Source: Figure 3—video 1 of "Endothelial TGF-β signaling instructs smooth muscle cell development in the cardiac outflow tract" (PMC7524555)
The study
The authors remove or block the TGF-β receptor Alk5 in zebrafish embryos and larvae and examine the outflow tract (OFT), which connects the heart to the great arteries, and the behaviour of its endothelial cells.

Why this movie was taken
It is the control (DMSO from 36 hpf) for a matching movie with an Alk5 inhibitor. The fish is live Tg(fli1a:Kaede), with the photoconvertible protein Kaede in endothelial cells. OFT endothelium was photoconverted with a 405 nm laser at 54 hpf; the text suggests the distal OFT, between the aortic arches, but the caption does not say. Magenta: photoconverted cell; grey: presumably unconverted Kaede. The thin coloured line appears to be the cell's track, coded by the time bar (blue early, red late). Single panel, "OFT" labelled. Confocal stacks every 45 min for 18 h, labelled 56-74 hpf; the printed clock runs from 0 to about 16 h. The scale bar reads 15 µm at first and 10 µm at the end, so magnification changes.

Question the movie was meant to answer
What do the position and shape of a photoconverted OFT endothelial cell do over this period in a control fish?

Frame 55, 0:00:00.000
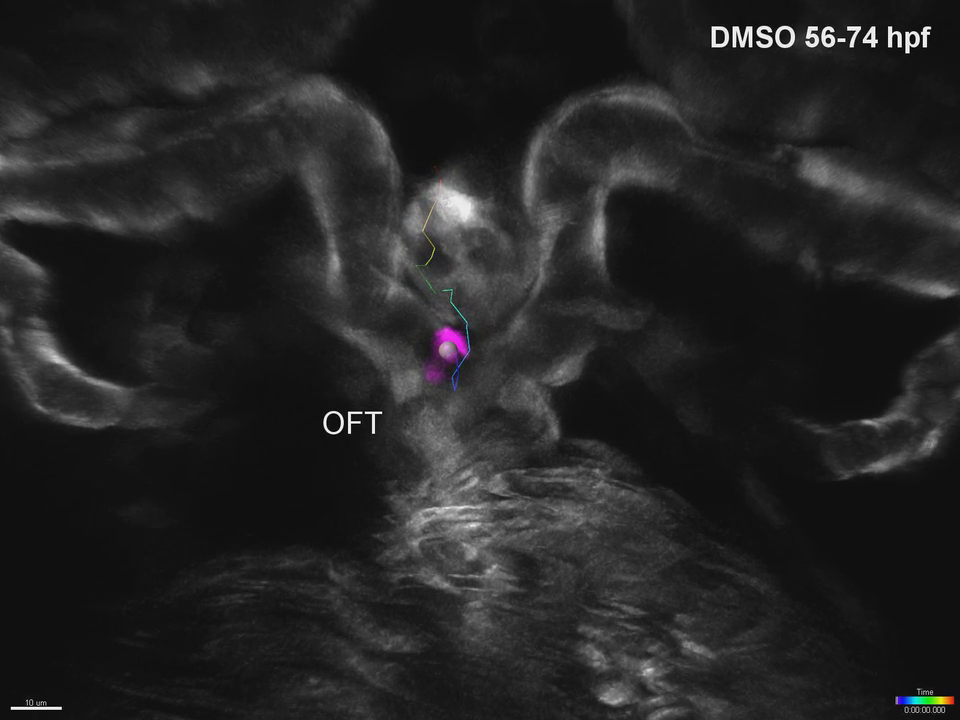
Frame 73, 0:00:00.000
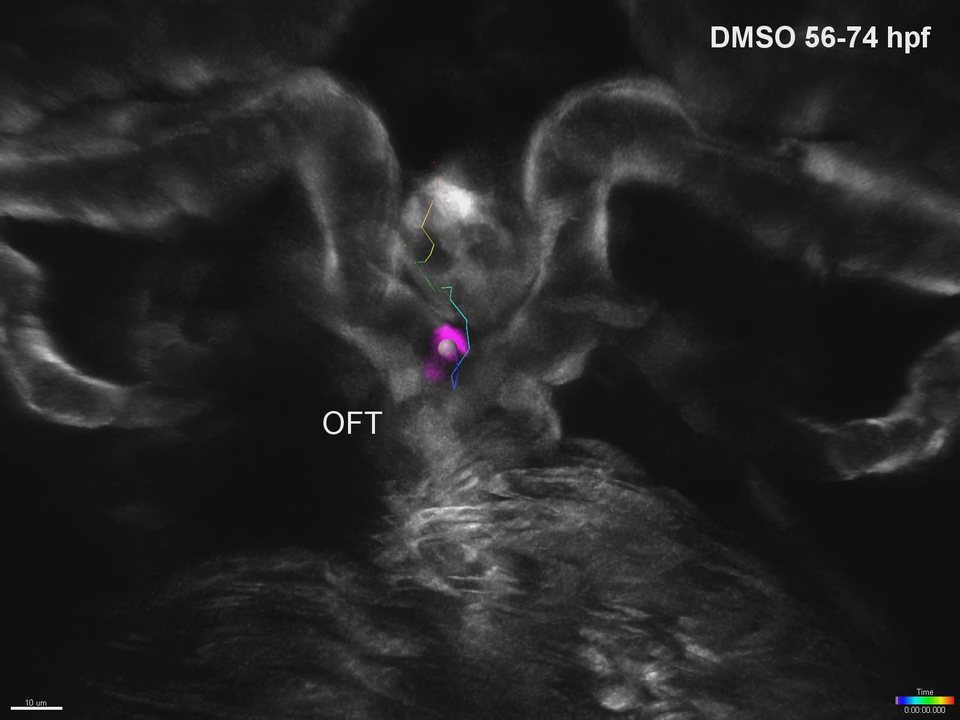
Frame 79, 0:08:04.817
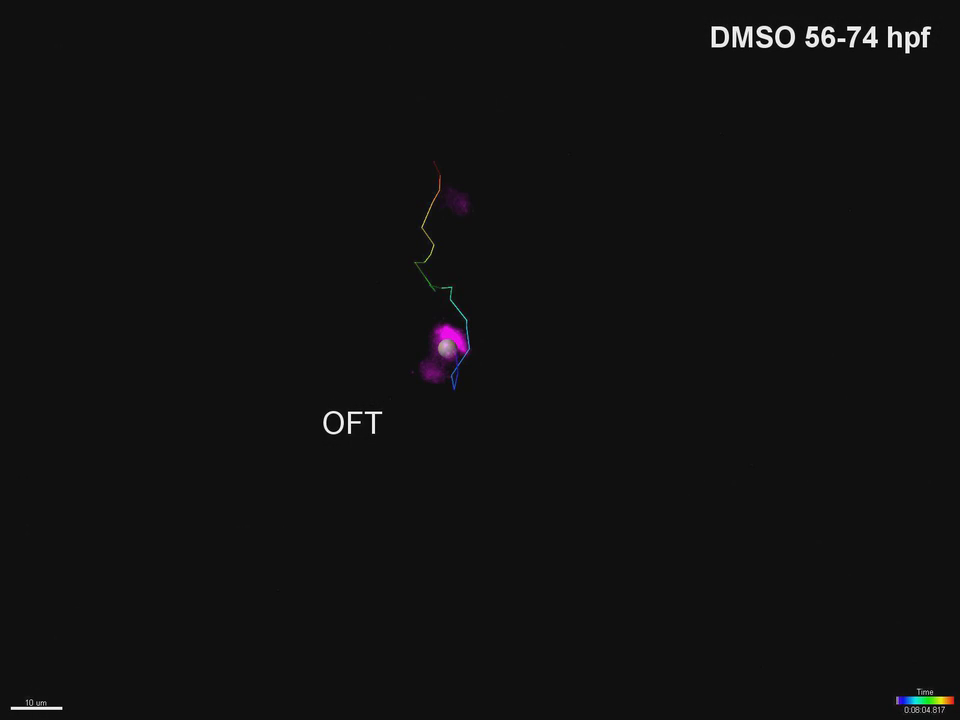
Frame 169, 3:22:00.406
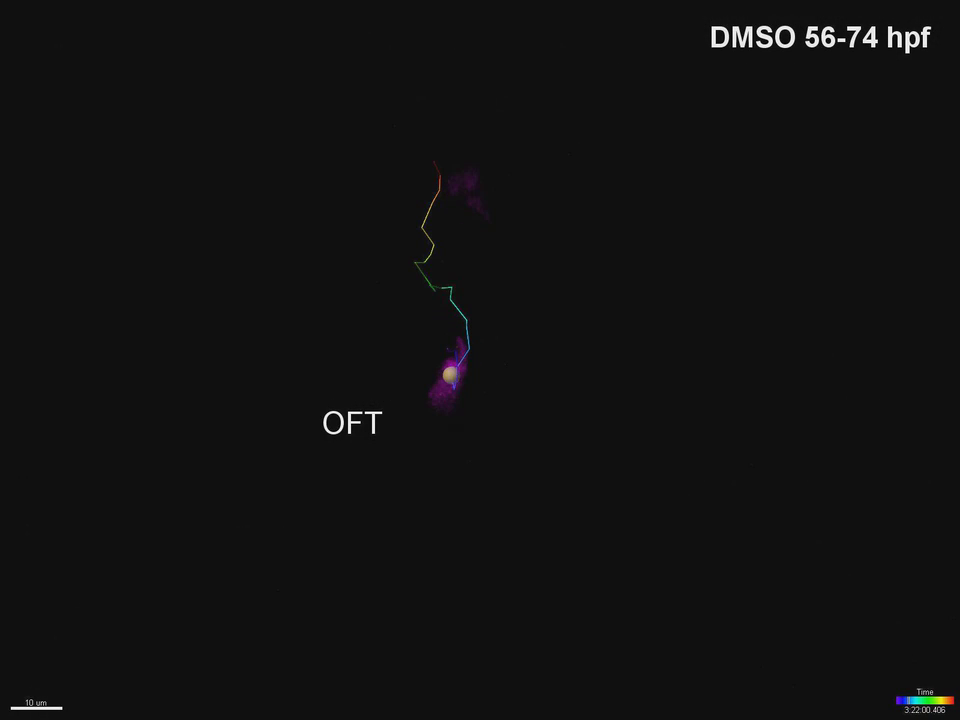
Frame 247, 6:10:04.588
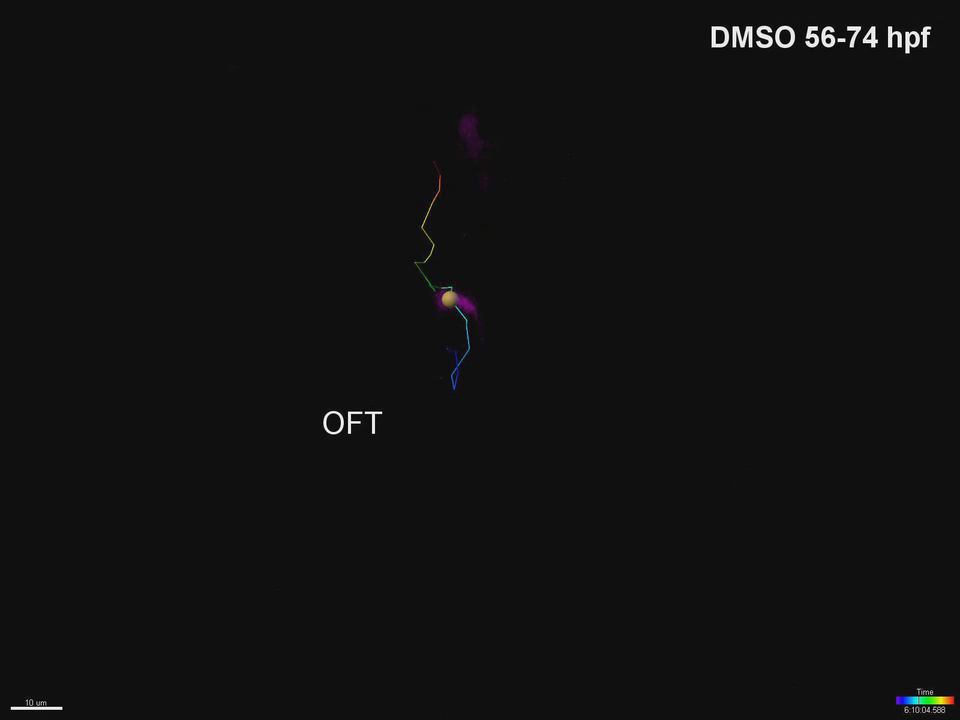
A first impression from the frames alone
Tissue ahead of the cell moves away from the heart faster than the cell, suggesting axial stretch of the OFT. Seen: the faint arch-side patch starts beside the end of the drawn path and passes beyond it by frame 267. My notes put it about 25 µm from its start by 8 h, against about 12 µm for the cell. Their separation therefore grows even though the cell itself advances. At 16 h the distal chamber also lies farther from the ventricle than the distal OFT did at 0 h. Inference: displacement may increase with distance from the heart, as expected if the OFT wall elongates or is pulled by pharyngeal growth. Much of the apparent migration could then be carriage, and the cell could even lag the tissue ahead of it. This would change what the control track means in a comparison with Alk5 inhibition. The patch may be bleed-through or a different layer, so its identity is uncertain.

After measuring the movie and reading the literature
Tracked vessel cell and tissue ahead both advance
In one control fish a faint glowing patch ahead of one tracked artery cell ends up farther from its start than the cell does after eight hours, but much of that difference comes from the cell first slipping back, after which the two advance at about the same average speed for some four and a half hours; whether the cell is carried by growing tissue or moves by itself was not tested.

When the zebrafish ventral aorta (VA) forms, the end of the outflow tract (OFT) near the arches extends headward. The first reader noticed that a faint red patch ahead of the tracked control cell moves away from the heart faster than the cell, and inferred that the OFT stretches and that the cell may lag.

First, the limits. This is one cell and one patch in one fish. The landmarks needed to separate carriage from migration are hidden between the first and last time points. The one coupling test I could run came out against tight carriage: from 2.7 to 8 h step-by-step movements of cell and patch are uncorrelated (r = -0.13, 8 steps).

The displacement is real. At a constant 51 px per 10 µm the patch advances 24.9 µm and the cell 10.2 µm by 8 h; separation grows from 28 to 43 µm. The patch is not simple bleed-through: none of 908 equally grey pixels elsewhere is red.

A steady gradient is not seen. For 2.7 h the patch is still while the cell slips 8 µm heartward. From 2.7 to 7.3 h both advance at 4.4 µm/h and separation is flat (0.02 ± 0.44 µm/h). The last gain comes as the patch breaks up, moving 7.6 µm from 6.7 to 8 h while the cell is still. The patch then vanishes and the cell advances a further 22 µm. At 16 h the cell is about as far from the rostral tip as at 0 h, whereas its distance from the ventricle has roughly doubled, 25 to 57 µm (by eye; tip identity inferred).

The best reading, about 45%, is that cell and distal midline tissue share a rostral advance as the VA forms, so some of this track may be carriage. Mechanism is untested. A separate structure moving by itself (25%), with active cell migration, fits the uncoupled steps. Figure 3K shows a comparable red cluster ahead of the OFT in an inhibitor fish, but the inhibitor movie has no clear moving counterpart (0 of 1).

The source paper already reports that distal, not proximal, OFT cells end in the VA; it does not separate carriage from migration. Griffin et al. (PMC13195751) document outgrowth of the anterior VA between 50 and 72 hpf, and PMC8091578 describes the thyroid moving headward along the same vessels. What is left as new is the timing of one cell against one patch. Tracking several converted spots in 3D against the valve and arch roots, in control and inhibited fish, would decide.

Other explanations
1. Axial stretch ahead of the cell (about 15%). For: net separation +14.7 µm by 8 h; slope 1.29 ± 0.27 µm/h. Against: flat from 2.7 to 7.3 h (0.02 ± 0.44 µm/h); cell-tip gap not larger at 16 h. One cell and one patch cannot define a strain profile.
2. Separate structure in another layer, moving independently (about 25% as the whole explanation; the reader's own refuting condition). For: step movements uncoupled from 2.7 to 8 h; patch lies on the isolated bright midline tuft; Figure 3K has an isolated red cluster ahead of the OFT. Against: matched mean speed for 4.7 h, which could be coincidence with n = 1.
3. Sample drift or tilt (about 15% as the main cause of the shared advance). For: no landmark mid-movie. Against: not pure translation (0-2.7 h and 6.7-8 h); cell-ventricle distance grows between endpoints.
4. Active migration of the cell, not excluded and compatible with rival 2. The authors favour movement toward the VA.
5. Bleed-through of green (about 5%). For: the patch is on the brightest grey tuft (99.9th percentile). Against: at matched grey, 0 of 908 and 0 of 48 pixels elsewhere carry magenta; at 16 h only 1.4% of 6,649 bright pixels do. Even so it would follow real tissue.

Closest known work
Nearest: PMC13195751 (Griffin et al. 2025; opened): zebrafish VA is bilateral at 48 hpf and a single midline vessel by 72 hpf; the anterior segment undergoes 'significant outgrowth and fusion', 'increasing dramatically in length'. Same: the growth that could carry the cell. Differs: separate embryos imaged at fixed stages, no single-cell track. Left as new: only the timing of one cell against one patch in one fish.
PMC8091578 (thyroid 3D imaging; opened): the thyroid lies by the OFT at 48 hpf then moves along hypobranchial arteries and VA toward the head. Same: midline tissue moving rostrally at this stage. Differs: thyroid, no endothelial tracking.
PMC7524555 (source; opened): distal but not proximal OFT cells displace.
PMC4270488 (mouse Vangl2, OFT lengthening; search opening only): different species and tissue.

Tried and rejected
Zoom: bar constant, rejected. Repeated frames: n is 13 time points for 0-8 h, not 220 frames. Pure translation: rejected. Bleed-through: matched-grey test, 0 of 908 pixels, largely rejected. Step coupling as proof of carriage: my first r = 0.63 does not survive inside 2.7-8 h (r = -0.13), so I withdrew it and lowered the probability from 60% to 45%. Inhibitor movie: noisy patches only; one lies heartward and drifts heartward (y about 312 -> 337 px over the first part), so its distance from the cell also grows, but it is too faint to count. Registering 0 h to 16 h: anatomy changes too much, landmarks by eye. One script failed on import. Eight searches found no strain or carriage study of the zebrafish OFT/VA; the search covers only titles and abstracts of open papers.

